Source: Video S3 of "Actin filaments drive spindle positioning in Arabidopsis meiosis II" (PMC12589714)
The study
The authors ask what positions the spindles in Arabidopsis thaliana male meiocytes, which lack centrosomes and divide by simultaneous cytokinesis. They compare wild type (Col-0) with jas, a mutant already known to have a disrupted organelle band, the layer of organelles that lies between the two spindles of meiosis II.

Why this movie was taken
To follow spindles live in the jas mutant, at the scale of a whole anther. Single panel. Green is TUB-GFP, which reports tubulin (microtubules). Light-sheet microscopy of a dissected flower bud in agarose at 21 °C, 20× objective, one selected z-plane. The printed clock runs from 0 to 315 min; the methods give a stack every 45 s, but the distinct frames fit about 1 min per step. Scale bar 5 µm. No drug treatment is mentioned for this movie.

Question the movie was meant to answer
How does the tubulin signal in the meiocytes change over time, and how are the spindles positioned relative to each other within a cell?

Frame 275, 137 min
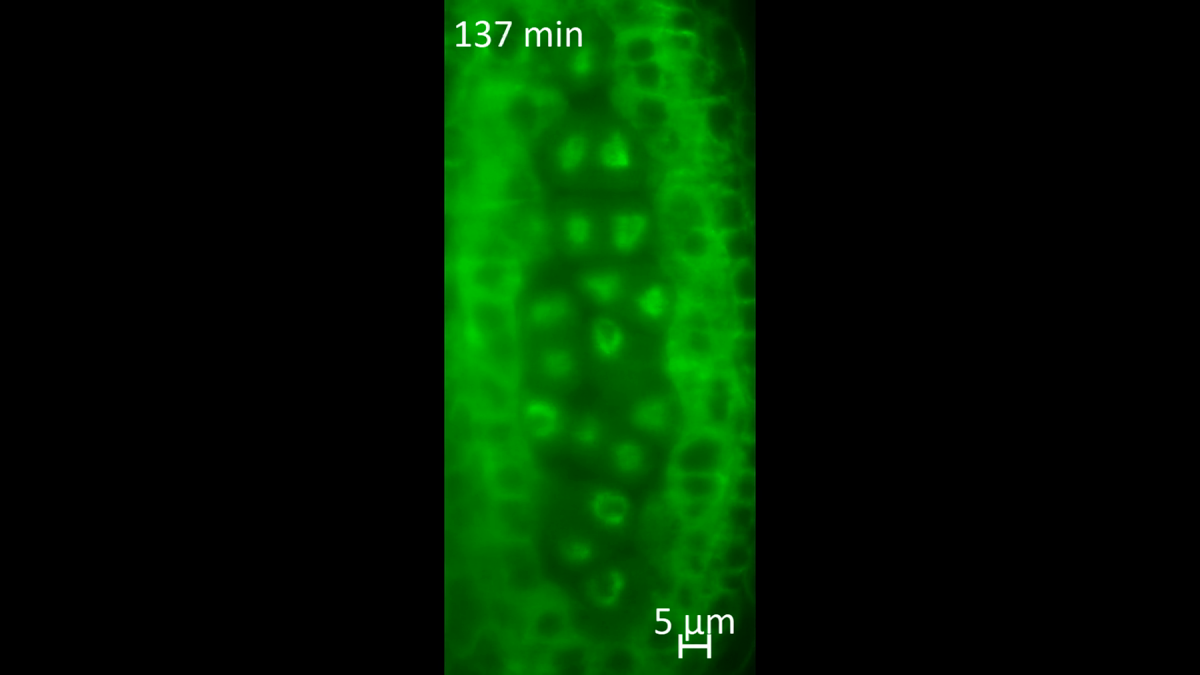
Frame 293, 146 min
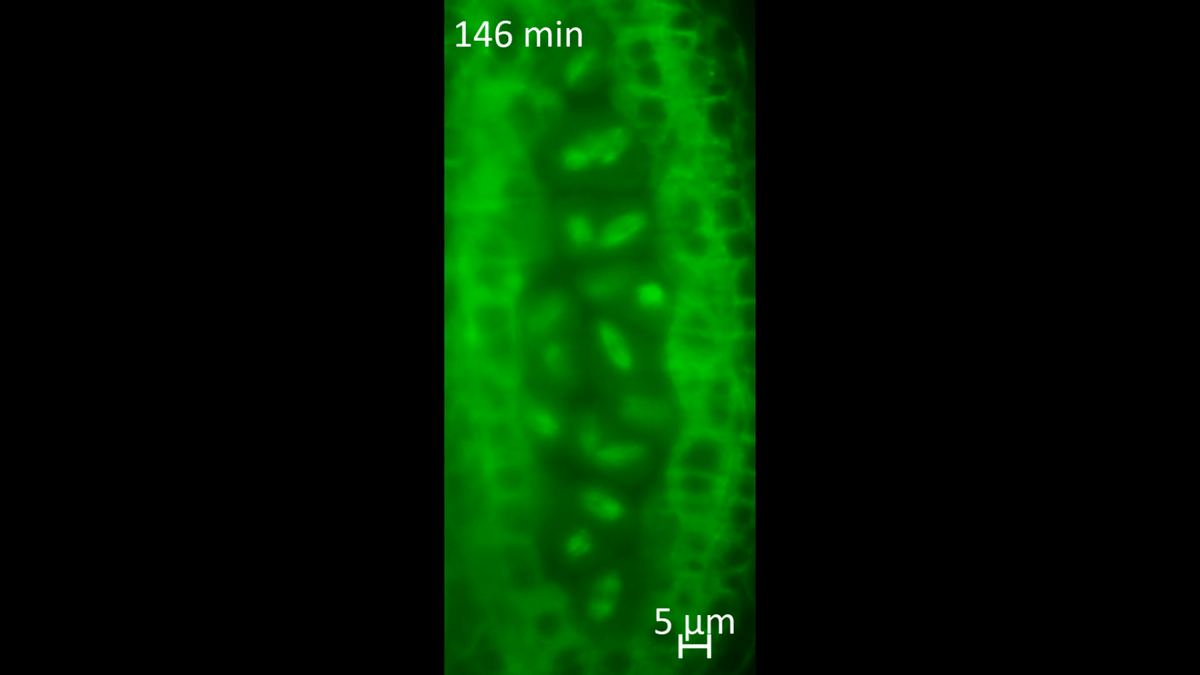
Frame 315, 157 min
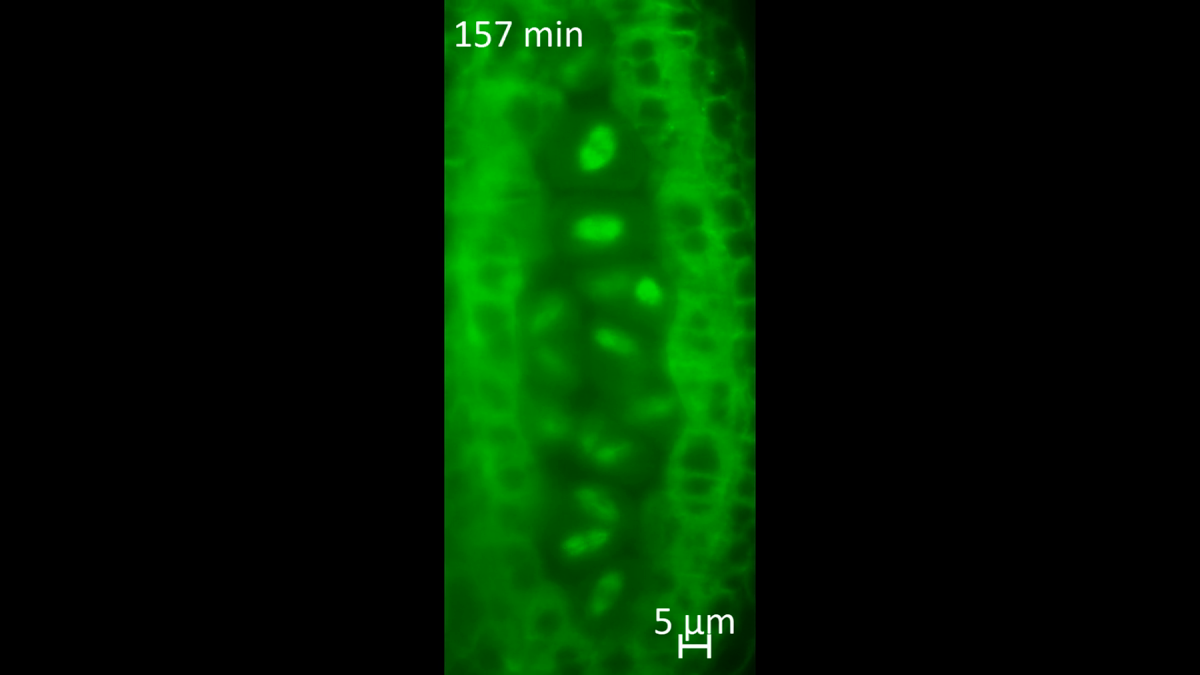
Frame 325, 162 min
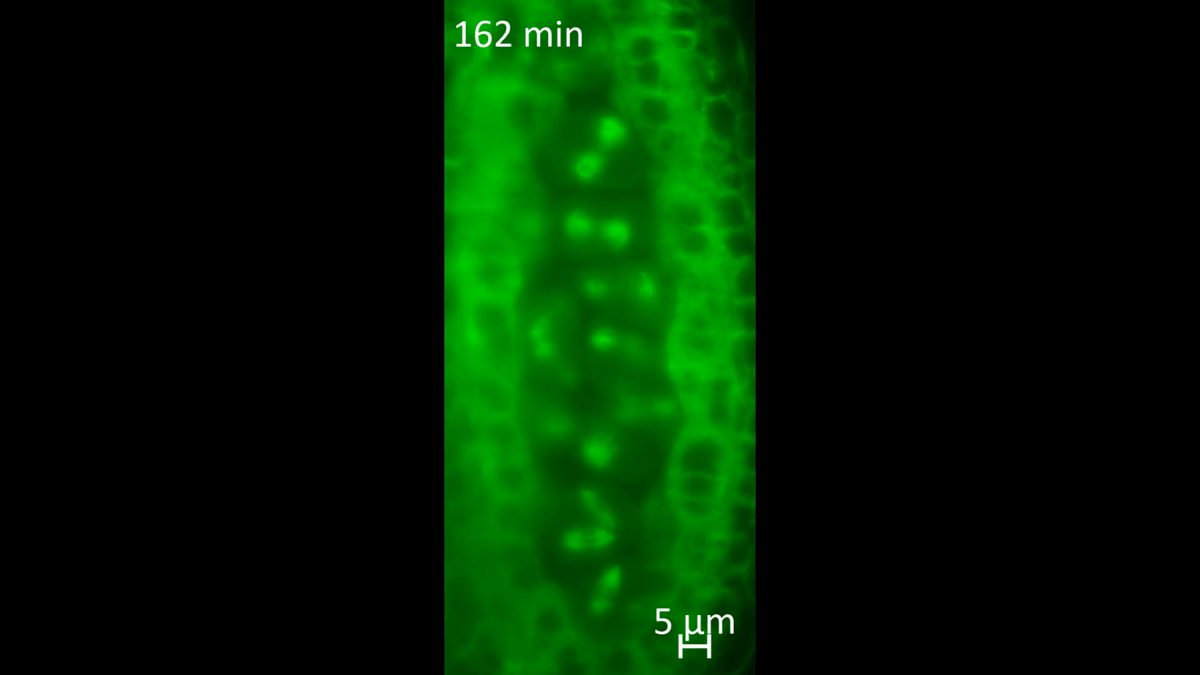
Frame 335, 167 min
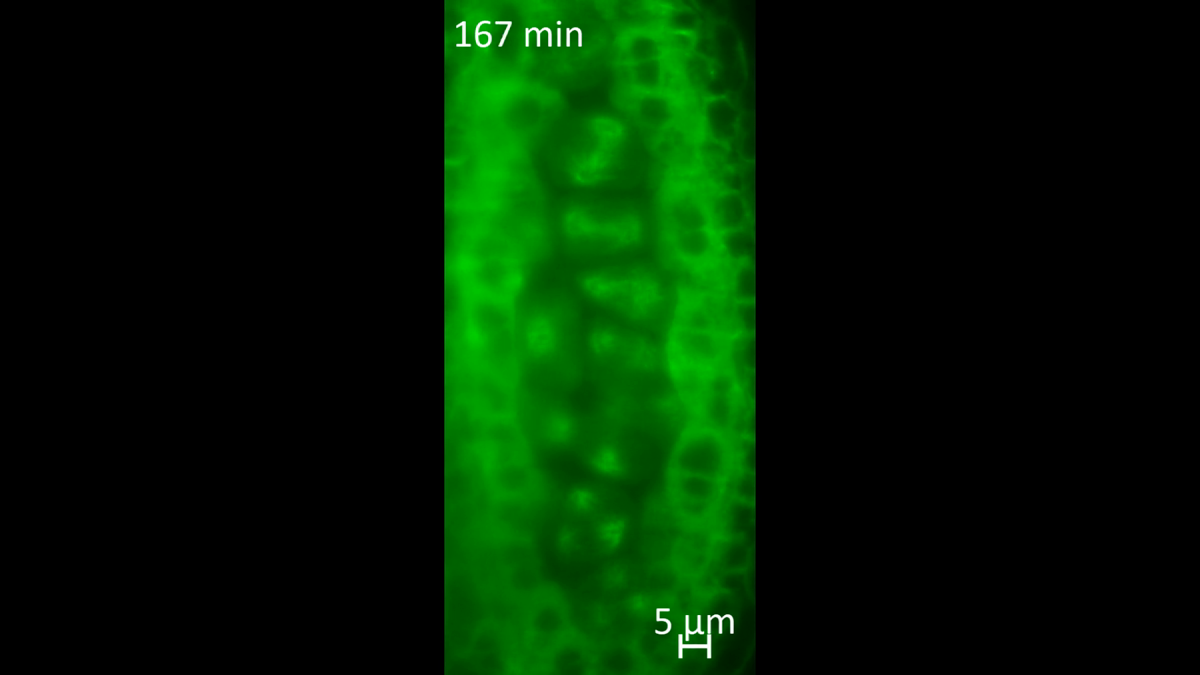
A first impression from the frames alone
Two already bipolar spindles join by their inner ends and become one shorter spindle that splits once. The pair is separate at 144-146 min. The inner ends then touch, and a continuous array of about 11 µm contracts to a single lens of about 8 µm centred midway between the two originals. At 158-162 min it separates into only two masses. If this is true end-on joining, two inner poles must have been dissolved or slid outward within minutes, which is more than sister spindles simply lying close together. In acentrosomal spindles, motors and crosslinkers could do this (inference). The midway position and the notes' estimate that the merged array holds about as much TUB-GFP as both spindles argue against one spindle just leaving focus.

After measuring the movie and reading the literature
Two neighbouring spindles join into one before dividing
In one pollen mother cell of a plant mutant that cannot keep its two second-division spindles apart, the two spindles appear to touch near their inner ends, contract within minutes into one normal-sized spindle, and then pull apart into just two groups.

What cannot be tested comes first. The movie is one plane of tubulin, so depth, poles and chromosomes are unseen, and my only substitute, nuclear size, was uninformative.

In the second meiocyte from the top, two second-division arrays are separate at 141-145 min: a clear spindle on the right and a smaller body on the left, probably a tilted spindle, though its two poles are not visible. They swing from a V into a line, touch near the inner ends at 146-148 min, and the dark gap is gone by 150 min. The joint body shortens from both sides, 11.7 to 7.1 µm between 146 and 153 min, then divides once, giving two masses by 162 min and two nuclei in this plane.

A stage or focus jump is unlikely: neighbouring tissue is steady to 0.2 pixel. Simple fading of one spindle is also unlikely. At the tightest stage the signal is 82-86% of the pair and about 1.3 times the right spindle alone, while three other spindles change by -19 to +20%. The later rise proves nothing, because this cell's meiosis I spindle also brightened 1.5-fold before anaphase.

The end-on form was seen in 1 of 5 jas cells examined. The top cell, also shown in Video S4, merges mostly side-to-side; two lower cells touch or overlap without clear fusion; the third is unresolved. In the wild-type anther 0 of 3 pairs merged. There is no independent anther.

Physical fusion is likely (about 0.7, inference). That the inner poles dissolved or slid past each other is not shown (about 0.3). Spindles stacked in depth would look almost the same, and the merged body is no larger in projection than the right spindle alone. Its size, close to this cell's meiosis I spindle, fits either reading.

The source paper already reports convergence, 'rejoining' and 'closed or fused' spindles in jas and plots distance, but does not separate close from fused or describe this sequence. Fused second-division spindles are established in Atps1 and, per a review, jason. Live fusion of two spindles has been filmed in one maize meiocyte, by joining proximal poles and jackknifing. What is left as new is small: one live meiosis II case that straightens and shortens instead of visibly folding. The authors' original z-stacks would settle it.

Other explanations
1) The two spindles slide over each other and lie stacked in depth, then run parallel anaphases (about 0.23). For: projection conserves summed signal; the merged area is no larger than one spindle; parallel unfused spindles are known in Atps1 and reported for jason. Against: one smooth lens, two masses, two nuclei in this plane. NOT excluded.
2) The left spindle leaves focus and the right one takes the middle (about 0.05). Against: at 152-154 min the sum is 1.26-1.33 times the right spindle alone while three other spindles change by -19 to +20%; the left edge moves inward continuously. For: this margin is modest, and a spindle in this cell can brighten 1.5-fold before anaphase.
3) Out-of-plane jackknife after pole contact (about 0.3 of true-fusion cases). For: known in maize (PMC9031645). Against: final axis stays along the line joining the pair; no folding seen.
4) The left body is an incomplete array absorbed by the right spindle (about 0.15, overlaps fusion). For: small size. Against: foreshortening would look the same.
5) Drift, splice or display artefact (about 0.02). Against: a check registration; distinct frames. Near-ceiling display would lower, not raise, the merged sum.

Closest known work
Nearest: PMC9031645 (opened), live maize male meiocytes: in one meiosis I cell two bipolar spindles fuse before anaphase by joining proximal poles and jackknifing into parallel alignment; cites earlier cases in neuroblasts and extracts. Same: plant acentrosomal male meiocyte, two spindles to one, one anaphase. Differs: meiosis I, assembly error, folding geometry. Left as new: one live meiosis II case in jas with straightening and shortening, seen in projection only.
PMC12589714 (opened): fused spindles in jas, see above.
PMC2581889 (opened): fixed Atps1 parallel, fused, tripolar spindles.
PMC10933213 (opened): fixed fused metaphase II plates, about 15% of meiocytes in two potato clones producing unreduced pollen; maps JAS homologues.
PMC9640475 (opened): review, jason gives tripolar, parallel and fused spindles. De Storme & Geelen 2011 (PMC3046594) could not be opened.
PMC8563290 (search abstract only, not opened): dual spindles in bovine zygotes.

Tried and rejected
- Nuclear diameter as a proxy for doubled chromosome content: telophase II 3.3-4.5 µm in the top two cells against telophase I 4.4-4.8 µm, so if anything NOT larger; but spread per nucleus was 0.7-3.7 µm and other cells gave 2.1-7.4 µm. Uninformative, and gives no support.
- Lower jas cells as repeats: the bottom cell makes a V with touching tips, keeps two spindles and shows three masses at 164 min; the cell above goes from V to overlapping, not clearly fused. Their dip values rose to 1.0 or stayed ≤0 depending on which body the fixed line crossed, so the metric was not trusted there. Third cell: dip 0.18 rising to 0.90 at 158, then 0.25 at 162; unresolved, already non-zero at the start.
- My first version compared lengths from two calibrations (29 and 31.5 px per 5 µm); corrected here.
- Late brightening (156-160 min) as fusion evidence: dropped, because the meiosis I spindle also brightens 1.5-fold before anaphase.
- Genotype doubt: S4, captioned jas, is the top cell of this movie.

